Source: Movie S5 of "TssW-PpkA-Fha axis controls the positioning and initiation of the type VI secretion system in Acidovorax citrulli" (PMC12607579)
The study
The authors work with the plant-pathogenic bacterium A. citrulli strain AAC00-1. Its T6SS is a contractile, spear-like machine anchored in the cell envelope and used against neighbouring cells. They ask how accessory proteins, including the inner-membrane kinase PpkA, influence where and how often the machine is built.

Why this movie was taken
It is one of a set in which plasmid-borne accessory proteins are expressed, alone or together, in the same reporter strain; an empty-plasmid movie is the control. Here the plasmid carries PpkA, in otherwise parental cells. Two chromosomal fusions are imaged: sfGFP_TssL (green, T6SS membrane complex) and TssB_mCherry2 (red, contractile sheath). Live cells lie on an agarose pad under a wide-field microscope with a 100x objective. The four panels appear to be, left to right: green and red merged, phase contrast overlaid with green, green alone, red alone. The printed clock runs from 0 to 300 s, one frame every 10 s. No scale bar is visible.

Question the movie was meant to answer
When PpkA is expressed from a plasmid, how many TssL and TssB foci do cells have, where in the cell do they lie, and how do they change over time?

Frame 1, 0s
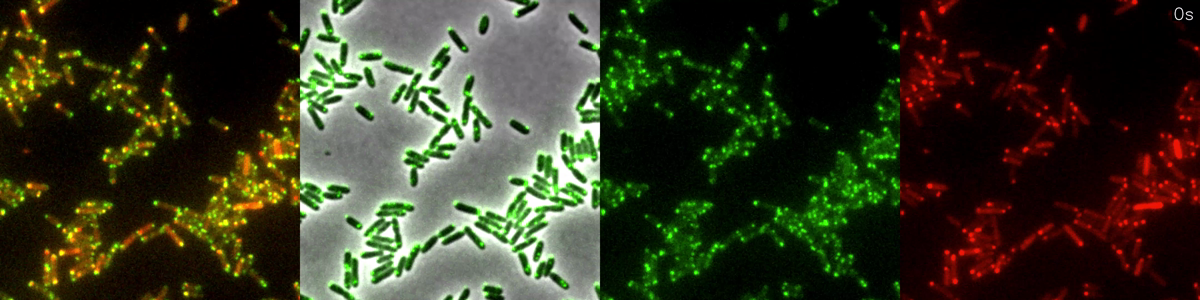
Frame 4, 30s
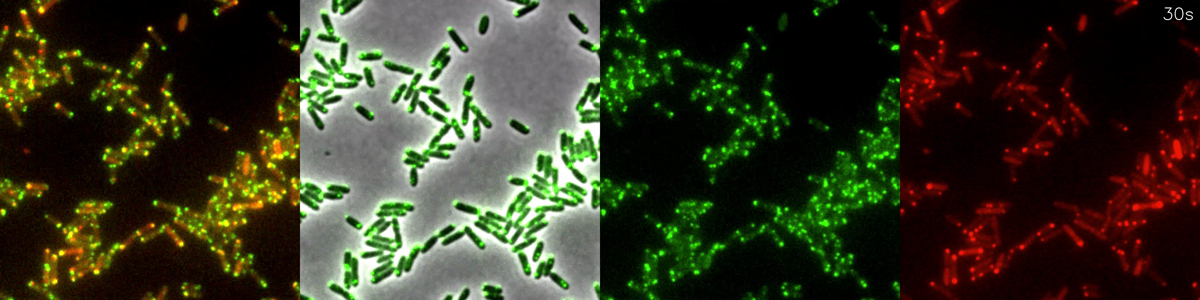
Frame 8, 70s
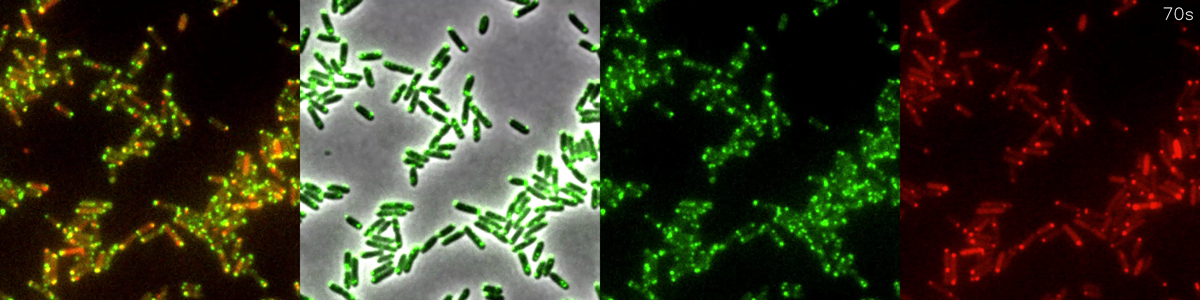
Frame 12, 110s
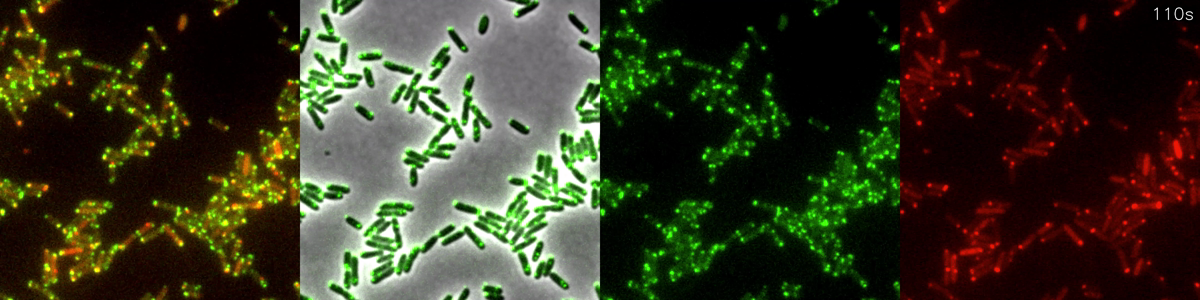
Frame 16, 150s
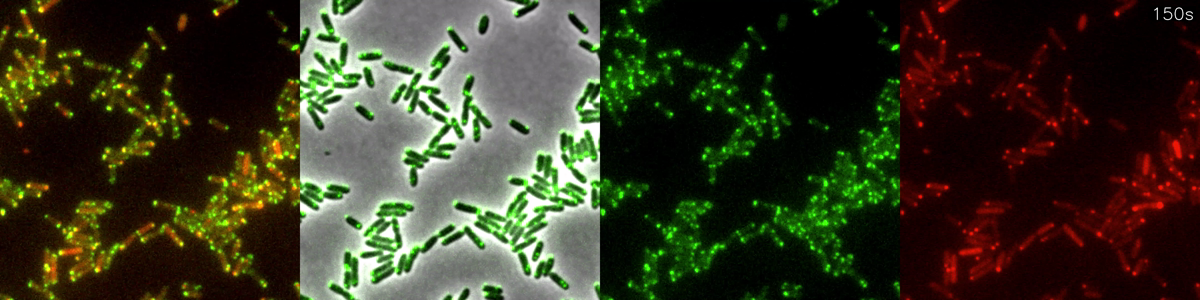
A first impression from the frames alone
TssL sites persist longer with plasmid-borne PpkA, without a clear rise in focus number. Measured for the earlier summary: among the brightest foci at 0 s, about 80% of TssL sites still hold a focus at 300 s here, against about 40% in the empty-plasmid movie; for TssB sites it is about 30% against 16%. Inference: extra PpkA may stabilise or lock sites more than it adds machines. In P. aeruginosa, removing the opposing phosphatase favours repeated assembly at one place, so the direction is plausible. Each condition is one field, and crowding and bleaching differ.

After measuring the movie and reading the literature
Extra PpkA kinase keeps T6SS bases in place
In one filmed field of bacteria with extra PpkA kinase, 209 of 228 membrane bases of the spear-like weapon stayed at the same spot for five minutes, against 98 of 239 without the extra kinase, while sheaths kept forming there about as often.

The type VI secretion machine is built on a membrane base containing TssL, from which a TssB sheath grows, contracts and is dismantled. The first reader proposed that plasmid-borne PpkA makes TssL sites last longer. The pixels agree, with limits: there is one field per strain, the mechanism is untested, and Movie S2 (ΔtssW with PpkA variants) was not opened.

Followed from 0 s, 209 of 228 TssL foci stayed visible for 300 s with PpkA, against 98 of 239 with the empty plasmid. Chance-corrected matching (0.68 vs 0.34) and detection-free correlation (0.84 vs 0.50) agree. Drift and bleaching are small, saturation is worse in the control, and matching foci for contrast and crowding widens the gap. Against this, tracking that tolerates movement narrows it to 86% vs 57%, so some control turnover may be short relocation.

The effect repeats in 3 of 3 fields with PpkA (PpkA+TssW 131/171, PpkA+Fha 234/264) and in 0 of 3 without (WT 157/302, ΔtssW 121/235). Supplementary Fig. S5 shows raised ppkA transcript in just those three strains.

Polar placement does not explain it. In cells I could segment, polar sites survive in 85 of 87 cases with PpkA and 28 of 46 without; non-polar sites in 83 of 89 and 19 of 47. Numbers per movie are small for PpkA+TssW, empty and WT.

The sites still work. Sheath episodes per TssL site are 1.09 with PpkA and 1.13 without, and new sheath runs last a median 90 s in both. After a sheath vanishes, the base is lost in 2 of 47 cases against 9 of 41, but sites without sheaths also turn over faster in the control, so firing is not shown to trigger loss. The TssB persistence claim is weak.

'Without a clear rise in focus number' holds for TssB, not for TssL, which rises per cell in the paper and in my count. Extra PpkA appears both to add TssL foci and to keep them.

Figs 2 and 6 and Supplementary Figs S3 and S5 give counts, positions, stills and controls; the only persistence plot found is TssB in ΔtssW. The nearest result is P. aeruginosa lacking the opposing phosphatase PppA, where baseplate foci are permanently retained; S. marcescens without PppA re-fires in place and kills less well. This is therefore a new case of a known kind: extra kinase, TssL itself, at polar and non-polar sites alike.

Untested: whether phosphorylation or PpkA scaffolding holds TssL, and whether slow relocation contributes to the lost killing.

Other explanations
1. Technical difference (drift, bleaching, crowding, saturation, threshold): against, checks. About 5%.

2. Sick or dead cells with frozen foci: against, sheath episodes are at the normal rate and killer-cell survival in competition is similar across strains (Fig. S5A,C,E). For: a few static uniformly red cells. About 3% as main cause.

3. Polar trapping: against, the gap is present in non-polar foci (83/89 vs 19/47) and ΔtssW is polar without persistence. For: in ΔtssW polar foci outlast non-polar ones (20/30 vs 9/24), and PpkA+TssW is the lowest PpkA movie. About 4% as main cause; a small contribution is possible.

4. Control foci move rather than vanish: partly true. Linked tracking raises empty to 0.57 and ΔtssW to 0.77, though permissive linking also joins neighbours. Still a difference in site retention; about 15% that it is the larger part.

5. Field or day variation: three against three consistent fields argue against, but no replicates. About 7%.

6. Idle locking (sites never fire): against for PpkA alone (19% of sites without a TssB episode vs 13%). Plausible for PpkA+Fha (45%) and partly PpkA+TssW (30%).

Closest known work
PMC6657622 (opened), nearest: in P. aeruginosa ΔpppA, TssK baseplate foci are 'static, permanently retained at one perimembrane site', and TssB sheaths assemble repeatedly there. Same: tipping the kinase/phosphatase balance fixes the site while sheaths form. Differs: phosphatase loss, not extra kinase; TssK, not TssL; another species; sheath kinetics changed there but not here.

PMC6082577 (opened): S. marcescens ΔpppA re-fires in place, with TssB foci about 1.5x and killing reduced; suggests PppA may promote disassembly of the basal machinery. Differs: follows TssB over time, not TssL; no PpkA overexpression in the passages read.

PMC4594159 (opened): S. marcescens TssL spots relatively fixed, many without TssB; basal behaviour, no kinase perturbation in the passages read.

PMC3953482 (abstract only): A. tumefaciens TssL is phosphorylated, a possible route.

PMC12607579 (source): PpkA binds TssL and its condensates recruit the TssL cytoplasmic domain; lifetimes not reported.

LEFT AS NEW: extra kinase gives retention of TssL itself, in A. citrulli, in both polar and non-polar sites.

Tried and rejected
- Drift, repeated frames, bleaching, saturation, crowding, threshold: rejected as the cause.
- Polar trapping: tested per focus in segmentable cells and rejected as the main cause.
- TssB site persistence: not robust.
- 'Without more machines': holds for TssB; for TssL it holds per mask area only and is contradicted per cell, by my count (1.84 vs 1.50) and the authors'.
- Idle locking: rejected for PpkA alone.
- First co-localisation test uninformative because nearly all cell pixels scored TssB-positive; replaced by episode counts with an off-site control.
- Fha-alone dropped as a control: detected 'foci' mostly noise (10 s correlation 0.58).
- Not run: Movie S2, replicate fields, kinase-dead PpkA, PppA co-expression.

